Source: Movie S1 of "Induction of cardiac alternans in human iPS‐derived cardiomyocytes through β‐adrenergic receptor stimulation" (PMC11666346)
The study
The authors grow cardiomyocytes from human induced pluripotent stem cells (line 201B7) and measure their contraction force and calcium signals, testing how drugs such as isoproterenol, a β-adrenergic receptor agonist, and the culture environment affect them.

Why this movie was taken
It is the recording before isoproterenol; a paired movie shows the cells after 1 µM of the drug. Cells were seeded in a 96-well plate and loaded with a calcium-sensitive dye (EarlyTox Cardiotoxicity Kit; green, GFP filter). They were kept in M199-based medium under atmospheric conditions (about 0.04% CO2), without electrical pacing. Para-aminoblebbistatin (25 µM) was added 20 min before observation to stop contractile movement. Single panel, widefield fluorescence, 2X objective; the paper's image from this experiment shows cells in a well of the plate. Images were taken every 50 ms for 20 s. No clock or scale bar is visible in the first and last frames.

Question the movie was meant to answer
Before the drug, does the calcium signal change over time, and if so, how regular are the changes in timing and size, and do they differ across the field?

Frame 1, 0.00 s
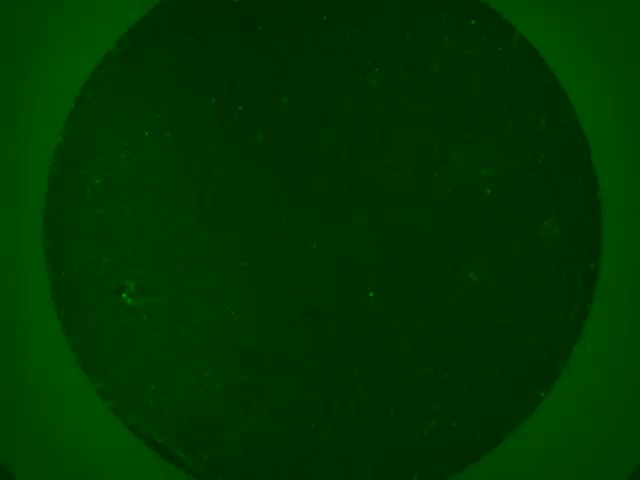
The well holds a sheet of human iPSC-derived cardiomyocytes, which in culture generally fire on their own. In such cells, pacemaker-like depolarisation, driven by inward membrane currents and calcium cycling from the sarcoplasmic reticulum, opens L-type calcium channels. The entering calcium triggers further release through ryanodine receptors, then SERCA and the sodium-calcium exchanger clear it. Where gap junctions couple the cells, one leading site can recruit the whole sheet. Para-aminoblebbistatin blocks myosin but leaves this excitation largely intact, so changes in dye signal should mainly report cytosolic calcium rather than movement. With no pacing, any rhythm must come from the cells, giving the baseline against which isoproterenol, which normally speeds firing and calcium cycling through cAMP and PKA, will be judged.

At this moment most of the sheet is dim, darker than the surrounding plate, whose glow is background rather than cells, so calcium there is probably low. Cells on the left side of the well are clearly brighter than the rest. They may hold raised calcium while the others rest, or simply have taken up more dye or sit on a brighter background. The few bright specks and one cluster near the well's edge may be dying or clumped cells holding excess dye, or debris. One frame cannot separate a calcium difference from a loading difference; a fall or rise confined to the left would settle it.

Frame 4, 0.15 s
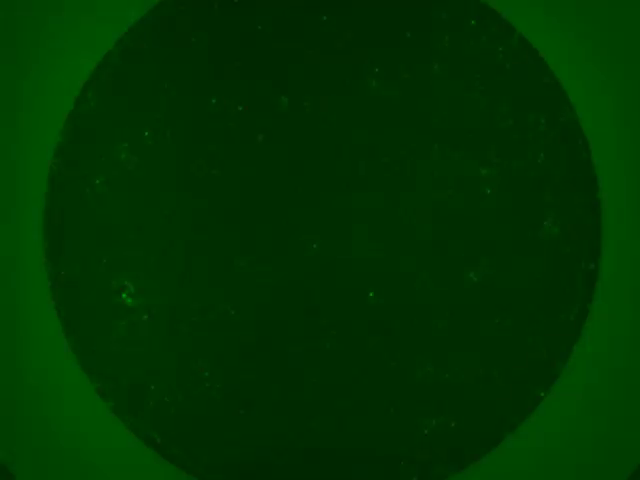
The left-hand cells are clearing calcium, probably from a beat that began before recording started. Within 0.15 s their dye signal drops by about a tenth of its displayed brightness, while cells on the right fall only a little and the plate outside the well stays level, which argues against a lamp change. The left side therefore started brighter because its calcium was higher, not only because it held more dye. Those cells may have fired later than the rest, or their transients may last longer; the decay alone cannot tell. A drop this fast fits SERCA pumping calcium back into the sarcoplasmic reticulum, with the sodium-calcium exchanger removing some across the membrane, far better than bleaching, which is usually more gradual and would affect both sides.

The sheet was thus not at rest at the start: its right side was close to diastole and its left side still in mid-decay. A later rise and a similar fall are needed to confirm a full transient. The bright specks and cluster stay in place, as expected with myosin blocked.

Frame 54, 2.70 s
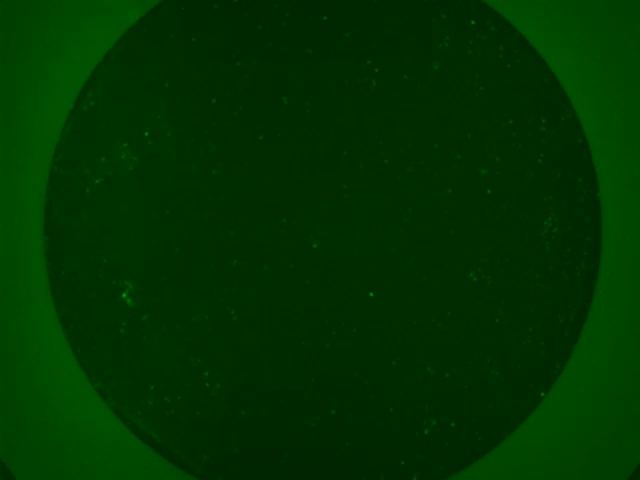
The cardiomyocytes finish the opening recovery, rest through a long diastole, and at 2.70 s begin to fire on the left. The left-hand dye signal goes on falling until about 0.75 s, after which the whole sheet holds a flat, low level to 2.65 s with no extra rise. The pause therefore lasts about 1.9 s, implying a slow intrinsic rhythm. During it, SERCA and the sodium-calcium exchanger would hold cytosolic calcium low while pacemaker-like cells drift toward threshold.

At 2.70 s the cells along the left edge of the well, upper and lower, are distinctly brighter, while the right side and the plate have not changed. The step is several times larger than the flicker at rest, so it is a real local calcium rise and most likely the foot of a new transient. Excitation would then enter the field from the left, either from a pacemaker-like group there or from cells just beyond the visible part of the well. The side that held calcium longest at the opening is thus also the side that rises first now, which points to longer transients there rather than late firing.

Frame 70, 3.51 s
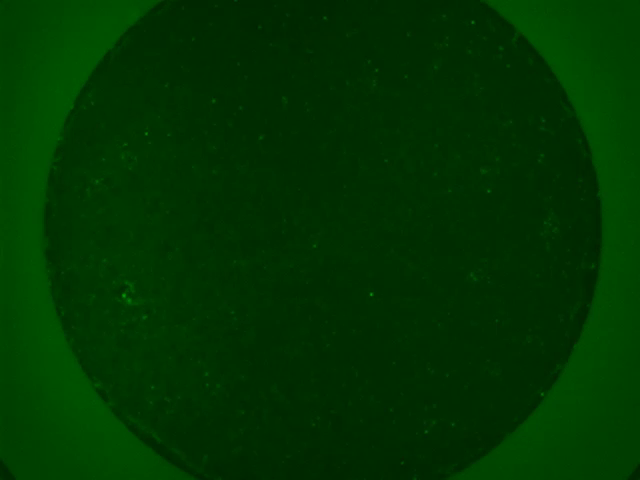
The cardiomyocytes fire a sheet-wide calcium transient that starts on the left. The left-hand cells already lead at 2.70 s while the right is still at rest; the rest of the sheet then rises within about 0.1 s, peaks between 2.85 and 3.0 s and falls through 3.51 s. The plate outside stays nearly level, so this is calcium, not lamp flicker. The fast rise and slower fall fit ryanodine-receptor release triggered by L-type calcium entry, followed by SERCA and exchanger clearance. Almost the whole sheet rises within one or two frames, as expected of well-coupled cells.

The centre and upper right brighten most, and by 3.51 s the centre and right have lost more than 85% of their rise. Cells on the left hold a near-peak plateau until about 3.36 s and still keep about 60% of theirs at 3.51 s. Because they rose first, late firing cannot explain their late fall: their calcium stays high for longer. The same left-sided decay opened the movie, at a level this beat reaches about 0.7 s after onset, suggesting a cycle of roughly 3.4 s, still to be confirmed by the next beat.

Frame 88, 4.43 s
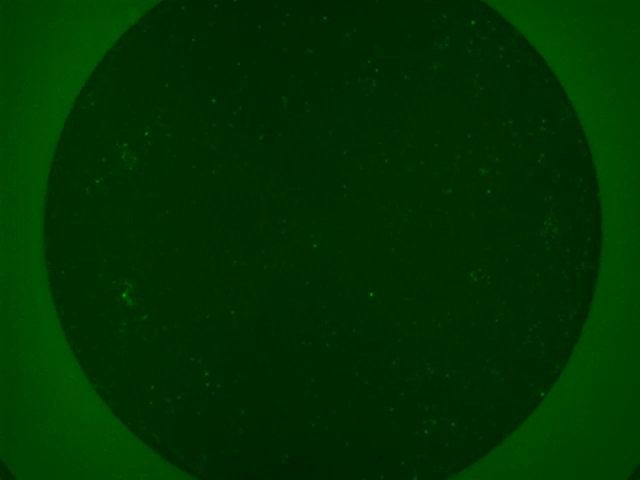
The cardiomyocytes finish clearing the beat's calcium and return to diastole. Residual dye signal in the left-hand cells fades mostly between 3.51 and 3.82 s, with a weak tail to about 4.1 s, then the sheet stays near its low floor through 4.43 s, with no second rise or local after-release. The transient therefore lasts about 0.9 s on the right and about 1.3 s on the left, measured to the last tenth of the signal. The slowing decline is what SERCA and the sodium-calcium exchanger would produce, as their flux drops when cytosolic calcium falls.

The left cells fall through half-height about 0.25 s after those on the right, although they fired slightly earlier. Once they start to fall, they do so almost as steeply as the right, so the difference lies mainly in how long calcium stays high. That would fit longer action potentials on the left somewhat better than weak SERCA pumping, though neither is measured here and a dye near saturation would also flatten the top. The bright cluster persists at low sheet calcium, consistent with static dye retention.

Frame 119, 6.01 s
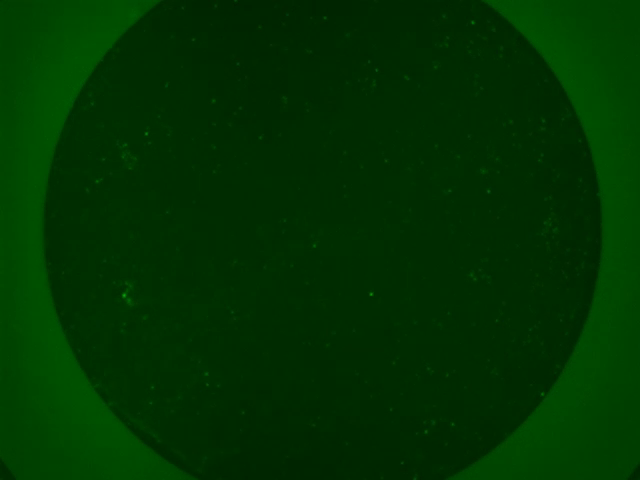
The cardiomyocytes rest for most of this interval and then begin their next calcium transient from the lower left. Dye signal stays at its diastolic floor through 5.95 s, with no local release that stands out from flicker. By 6.01 s, cells in the lower-left part of the well have gained about a fifth of a beat's brightness, including a thin arc along the well's edge, while cells on the right and the surrounding plate have not changed. Such a local start would fit pacemaker-like cells there reaching threshold first and opening L-type channels before current spreads through gap junctions, though it is caught in a single frame.

The previous beat also began on the left, about 3.3 s earlier, but along more of the left edge. The entry point may therefore shift a little from beat to beat, or lie just outside the imaged part of the well. The left cells again fire first, and on the last beat they relaxed last, so their transients are longer than those elsewhere. A sheet-wide rise next would confirm this.

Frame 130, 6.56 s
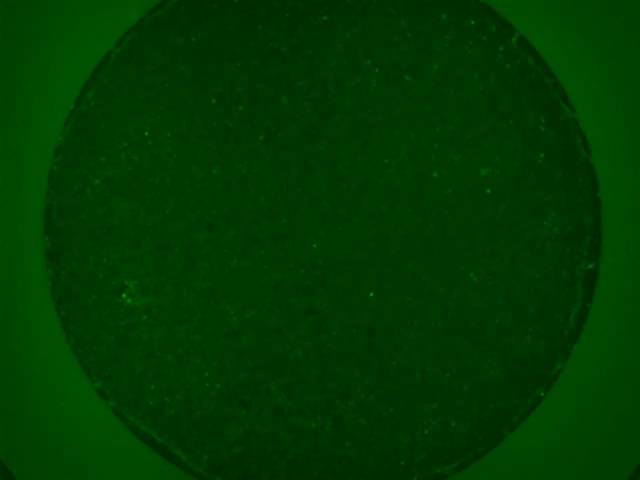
The cardiomyocytes fire the predicted second sheet-wide calcium transient, led from the lower left. Dye signal jumps across the well between 6.01 and 6.11 s, peaks by about 6.2 s, then declines through 6.56 s, with the plate outside nearly steady. At 6.06 s lower-left cells have made more than 80% of their rise while those on the upper right have made about 60%, so activation crosses the sheet in a few tens of milliseconds. The upper right and centre are brighter in absolute terms because their transients are larger, not because they fire first.

The two beats are about 3.3 s apart, roughly 18 per minute, with similar size and time course. That points to a repeatable intrinsic rhythm, although two beats cannot establish regularity.

By 6.56 s the right and centre have lost over a third of their rise while left-hand cells are still near their peak, so the earliest cells again hold calcium longest. The transient also lights up strands at the sheet's margin, separated from the well wall by a dark gap. These are probably live, coupled cardiomyocytes at a slightly detached edge. They hold their position as calcium falls, as expected with myosin blocked.

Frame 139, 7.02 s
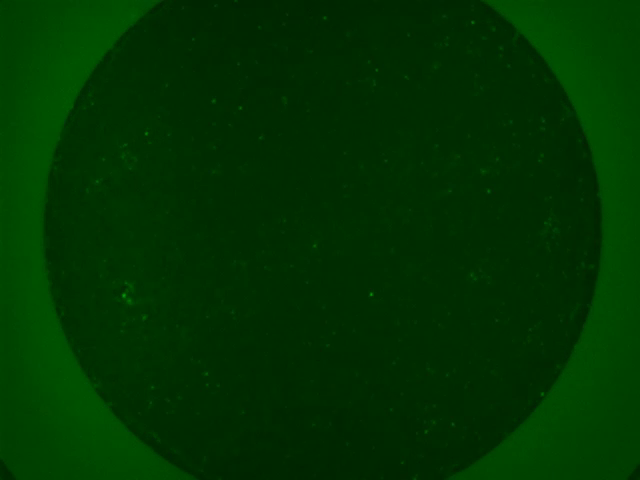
The cardiomyocytes clear the second beat's calcium and return toward diastole, again from right to left. By 6.82 s the centre, top and right of the sheet keep only about a quarter or less of their rise, while left-hand cells still hold about three quarters of theirs. By 7.02 s most of the sheet is almost at its floor and the left keeps about 30%. The left-sided tail repeats, so the gradient belongs to the sheet rather than to one beat.

The left cells pass half-height about 0.27 s after the right, even though they rose slightly first on this beat. Delayed activation through gap junctions therefore cannot produce the lag; the transient itself is longer there. Longer action potentials or slower calcium clearance, for example through weaker SERCA activity, remain possible.

The lower-left marginal strand fades with its neighbours, supporting live cells handling calcium, whereas the bright cluster persists, consistent with static dye retention. No after-release follows.

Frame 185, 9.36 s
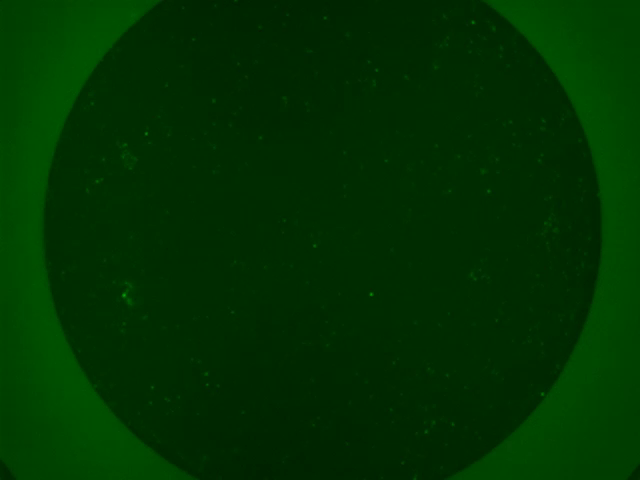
The cardiomyocytes rest through a long diastole. The last trace of the second beat's calcium leaves the left-hand cells between 7.02 and 7.43 s, about 1.3 s after onset. Dye signal across the sheet then stays flat at its low floor through 9.36 s, with no extra beat. No local release or after-beat stands out from the flicker, which suggests calcium stores stay stable at rest, though small sparks would be invisible at 2X.

A flat floor does not mean inactive cells: SERCA and the sodium-calcium exchanger probably balance leak and entry while pacemaker cells depolarise slowly, a voltage change this dye cannot report. A 3.3 s cycle puts the next beat at roughly 9.2 to 9.5 s. With no rise or left-sided brightening by 9.36 s, that rhythm is neither confirmed nor broken; a beat much later would show irregular timing.

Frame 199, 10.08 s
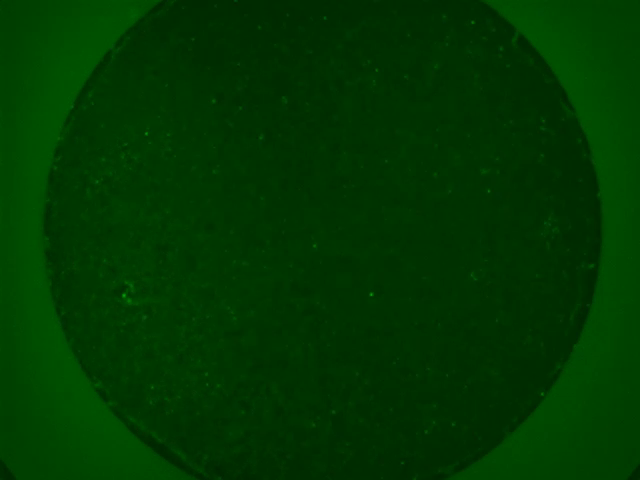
The cardiomyocytes fire a third sheet-wide calcium transient, close to schedule and again from the lower left. At 9.41 s lower-left cells have made about 40% of their rise while the upper right has made less than 10%; the rest follows by about 9.5 s. Dye signal peaks near 9.6 s and falls through 10.08 s, while the plate outside holds nearly steady. Three beats with the same leading side fit a stable pacemaker region in or near that part of the well.

Successive intervals are about 3.3 and 3.4 s, so timing is regular to within a few per cent but perhaps not exactly constant. The beats match in size to about 1%, which suggests that the sarcoplasmic reticulum refills to much the same load in each diastole, though neither store content nor voltage is measured.

By 10.08 s the right has lost about 70% of its rise, while the left, which fired first, still holds almost 90%. Longer action potentials or slower clearance there fit; late activation does not.

Beside the bright cluster, a short strand brightens and partly fades with the beat, so responsive cells probably border its static dye.

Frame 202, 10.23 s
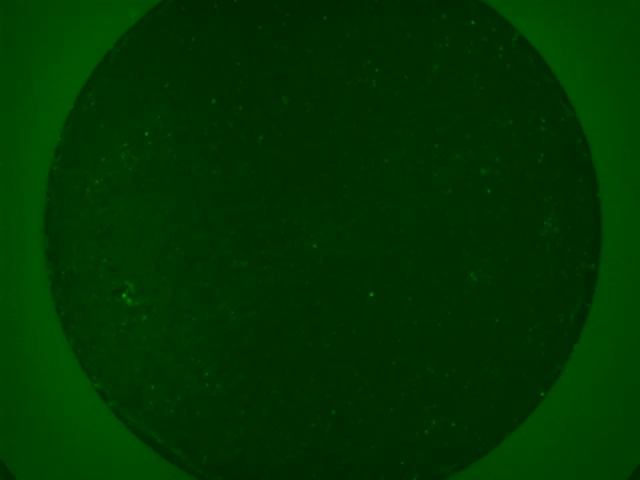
The cardiomyocytes keep clearing the third beat's calcium, and recovery advances from the right and centre of the sheet toward the left. Right-hand cells drop from about 30% of their rise at 10.08 s to little more than 10%, and central cells from about 40% to 14%. Left-hand cells have only just begun their steep fall: they go from nearly 90% to about 60% and now stand out as the last raised region.

The graded decline suggests a gradient in recovery time across the sheet rather than two distinct cell groups. Each cell probably lowers its own calcium through SERCA and the sodium-calcium exchanger, so the retreating border need not be calcium moving between cells. Because the left fired first, the border does not retrace the order of activation; it more likely reflects graded action potential duration or clearance rate, which the decay alone cannot separate.

About 0.8 s after onset, this stage matches the earlier beats. The strand beside the bright cluster fades further while the cluster persists, strengthening the view that live cells border static dye.

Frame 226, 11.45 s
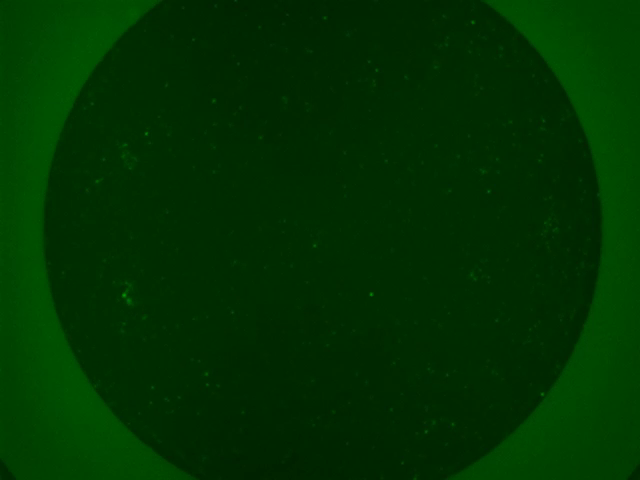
The cardiomyocytes finish clearing the third beat's calcium and settle into diastole. Left-hand cells, still well raised at 10.23 s, lose most of their signal by 10.43 s and reach their floor near 10.65 s, so the transient lasts about 1.3 s on that side, as in the second beat. The sheet then stays flat through 11.45 s with no after-release, and the bright cluster persists unchanged. Three similar recoveries suggest that SERCA and the sodium-calcium exchanger clear a comparable load each cycle.

As the left-hand cells relax, the dark gap between the sheet's margin and the well wall stops being distinguishable: resting cells look about as dim as the gap. The dye therefore reports very little at diastolic calcium, and slow drifts or small leaks could go unseen, so a flat floor is only weak evidence for stable stores. If the rhythm holds, the next beat should start near 12.7 s.

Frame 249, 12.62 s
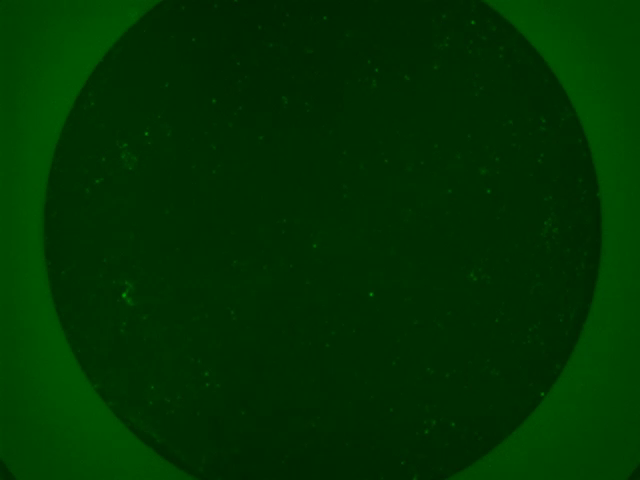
The cardiomyocytes rest through most of this interval, then start a fourth calcium transient from the lower left, close to the predicted 12.7 s. Dye signal stays at its floor through 12.57 s. By 12.62 s the lower-left cells have made about a fifth of their rise and the marginal strand, lost against the gap at rest, reappears along the well edge, while cells on the right and the plate have not changed.

This repeats the pattern at 6.01 s and the stronger lower-left lead at 9.41 s. Pacemaker-like cells in or near that region probably reach threshold first and recruit the sheet through gap junctions, though a site beyond the visible field remains possible.

The third beat began near 9.4 s, so this interval is about 3.2 s, against 3.4 s for the one before. The difference is larger than the frame spacing and suggests slight beat-to-beat variation in how fast the pacemaker reaches threshold. A sheet-wide rise must confirm the beat.

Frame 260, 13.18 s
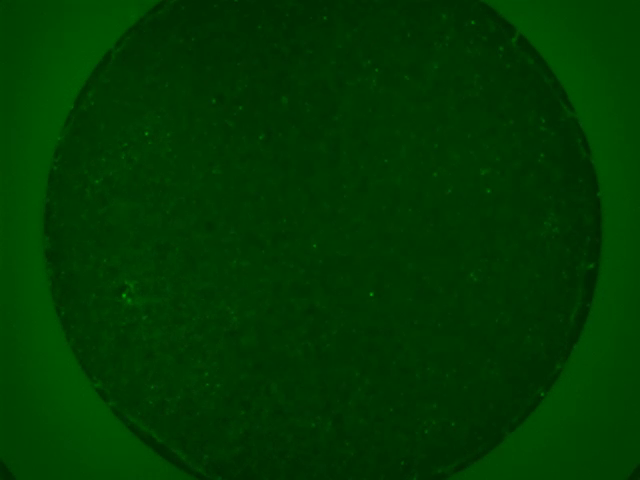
The cardiomyocytes fire a fourth sheet-wide calcium transient, confirming the lower-left rise at 12.62 s as its first sign. Dye signal is high across the well by 12.72 s, peaks near 12.8 s, then declines through 13.18 s while the plate holds nearly steady. Interpolating the rise between frames, the far right lags the lower left by only about 20 ms. Across a well roughly 6 mm wide that is an apparent speed near 20 to 30 cm/s, a rough figure at 50 ms per frame. Paced control iPSC-derived cardiomyocyte sheets elsewhere conduct at about 9 to 11 cm/s (PMC7844414), so this sheet is at least well coupled.

The last two intervals, about 3.4 and 3.2 s, differ by more than the sampling, so the rhythm varies by a few per cent around 3.3 s. Peak brightness still matches to about 1%, again suggesting a similar calcium load each beat.

By 13.18 s right-hand cells have lost almost half their rise, while left-hand cells keep over 90%. Since the left fires first, its lag must reflect a longer transient, through slower clearance or longer action potentials.

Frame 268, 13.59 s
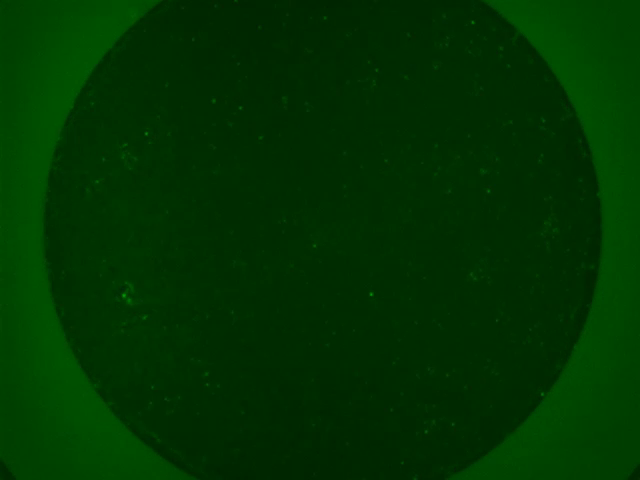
The cardiomyocytes clear most of the fourth beat's calcium, again from right to left. Right-hand and central cells drop to about a fifth of their rise by 13.38 s and are nearly at their floor by 13.54 s. Left-hand cells still hold three quarters of theirs at 13.38 s, then fall quickly to about 30% by 13.59 s. This matches the earlier beats at the same delay after onset, so the recovery gradient has now repeated four times and is a stable property of the sheet.

The left-hand cells hold a plateau about 0.6 s long, twice that on the right, and then fall about as quickly, taking some 0.35 s to go from 80 to 20%. A delayed but similarly steep decline would fit longer action potentials, which keep L-type channels open and the transient high for longer, somewhat better than weak SERCA pumping, which should stretch the decline itself. In single iPSC-derived cardiomyocytes, prolonging the action potential does lengthen the calcium transient (PMC6078349). Voltage is unmeasured here, and dye saturation could also flatten the top.

The lower-left marginal strand fades with its neighbours, while the bright cluster persists.

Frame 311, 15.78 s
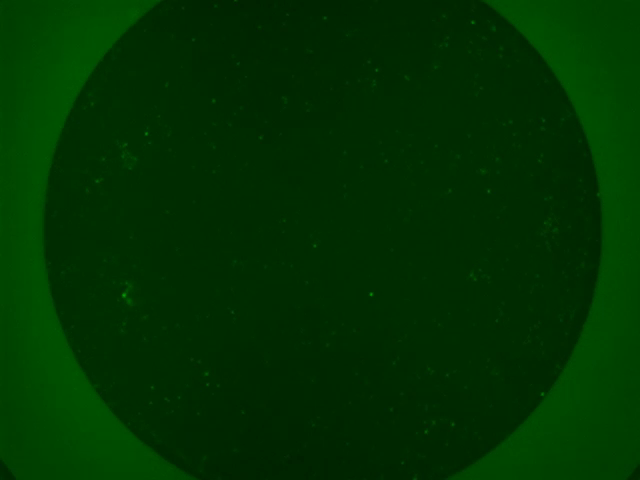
The cardiomyocytes finish clearing the fourth beat's calcium and stay in diastole. The faint glow in the left-hand cells is gone by 13.94 s, and the marginal strand again becomes indistinguishable from the gap beside the wall. The sheet then holds at its floor through 15.78 s, with no after-release. The absence of visible extra beats suggests that one slow pacemaker sets the rhythm, though weak or subthreshold activity could escape this dye.

The short strand beside the bright cluster relaxes later than the sheet around it, still visible at 13.94 s and fading toward a faint remnant by about 14.66 s. Its cells probably clear calcium more slowly, perhaps because they are stressed or thinly coupled near damaged neighbours, although compression could prolong so small a signal. The cluster itself persists.

From the earlier spacing, the next sheet-wide rise is due near 15.9 to 16.0 s, so a quiet sheet at 15.78 s, including the lower left, fits the rhythm.

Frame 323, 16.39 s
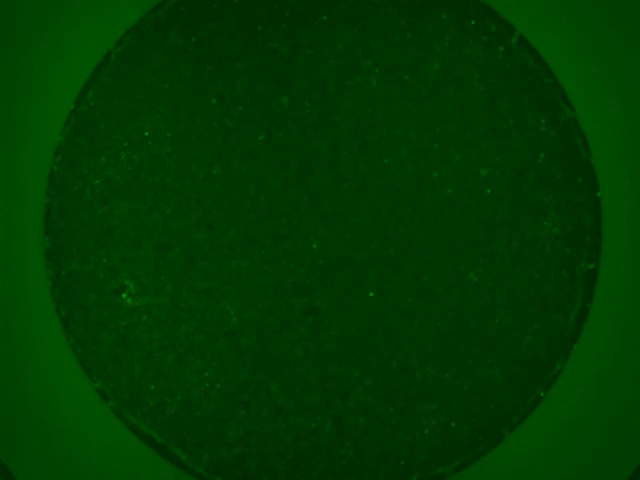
The cardiomyocytes fire a fifth sheet-wide calcium transient, once more led from the lower left. Dye signal is at its floor at 15.78 s; by 15.83 s lower-left cells have made over half their rise while the upper right has made less than a fifth. The whole well is high by 15.88 s, peaks near 16.0 s and falls through 16.39 s, while the plate holds nearly steady. The leading side is now the same on five beats, which supports one pacemaker region in or just beyond the lower-left part of the well.

This interval is about 3.2 s, a little shorter than the mean; four cycles average about 3.3 s, or 18 beats per minute. Similar peak brightness fits a store that refills to a similar load each time.

Activation crosses the sheet in about 30 ms, an apparent speed near 20 cm/s, consistent with good gap-junction coupling. Cells at the bottom of the well look dimmer because their transients are smaller, not later. By 16.39 s right-hand cells have lost about half their rise, while the left keeps more than 90%.

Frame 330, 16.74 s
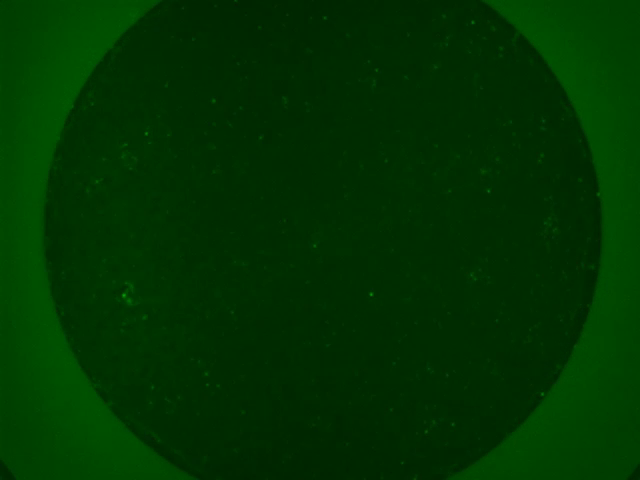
The cardiomyocytes clear most of the fifth beat's calcium, and recovery again crosses the sheet from right to left. Right-hand cells keep about 30% of their rise at 16.49 s, and right and centre are both below 20% by 16.59 s. Left-hand cells still hold about 70% of theirs at 16.64 s, then lose much of it by 16.74 s, keeping a third. That is about 0.9 s after onset, as in earlier beats, so transient duration is as repeatable as the rhythm.

The left passes half-height about 0.3 s after the right although it fired first, so late activation does not contribute. A delayed but steep decline fits longer action potentials there, without excluding slower clearance.

The marginal strand and the strand running from the bright cluster fade with the cells around them. A separate short streak just below the cluster does not: at 16.74 s it still holds most of its beat signal. Its cells probably clear calcium more slowly, as the lag seen after the fourth beat suggested. The cluster persists.

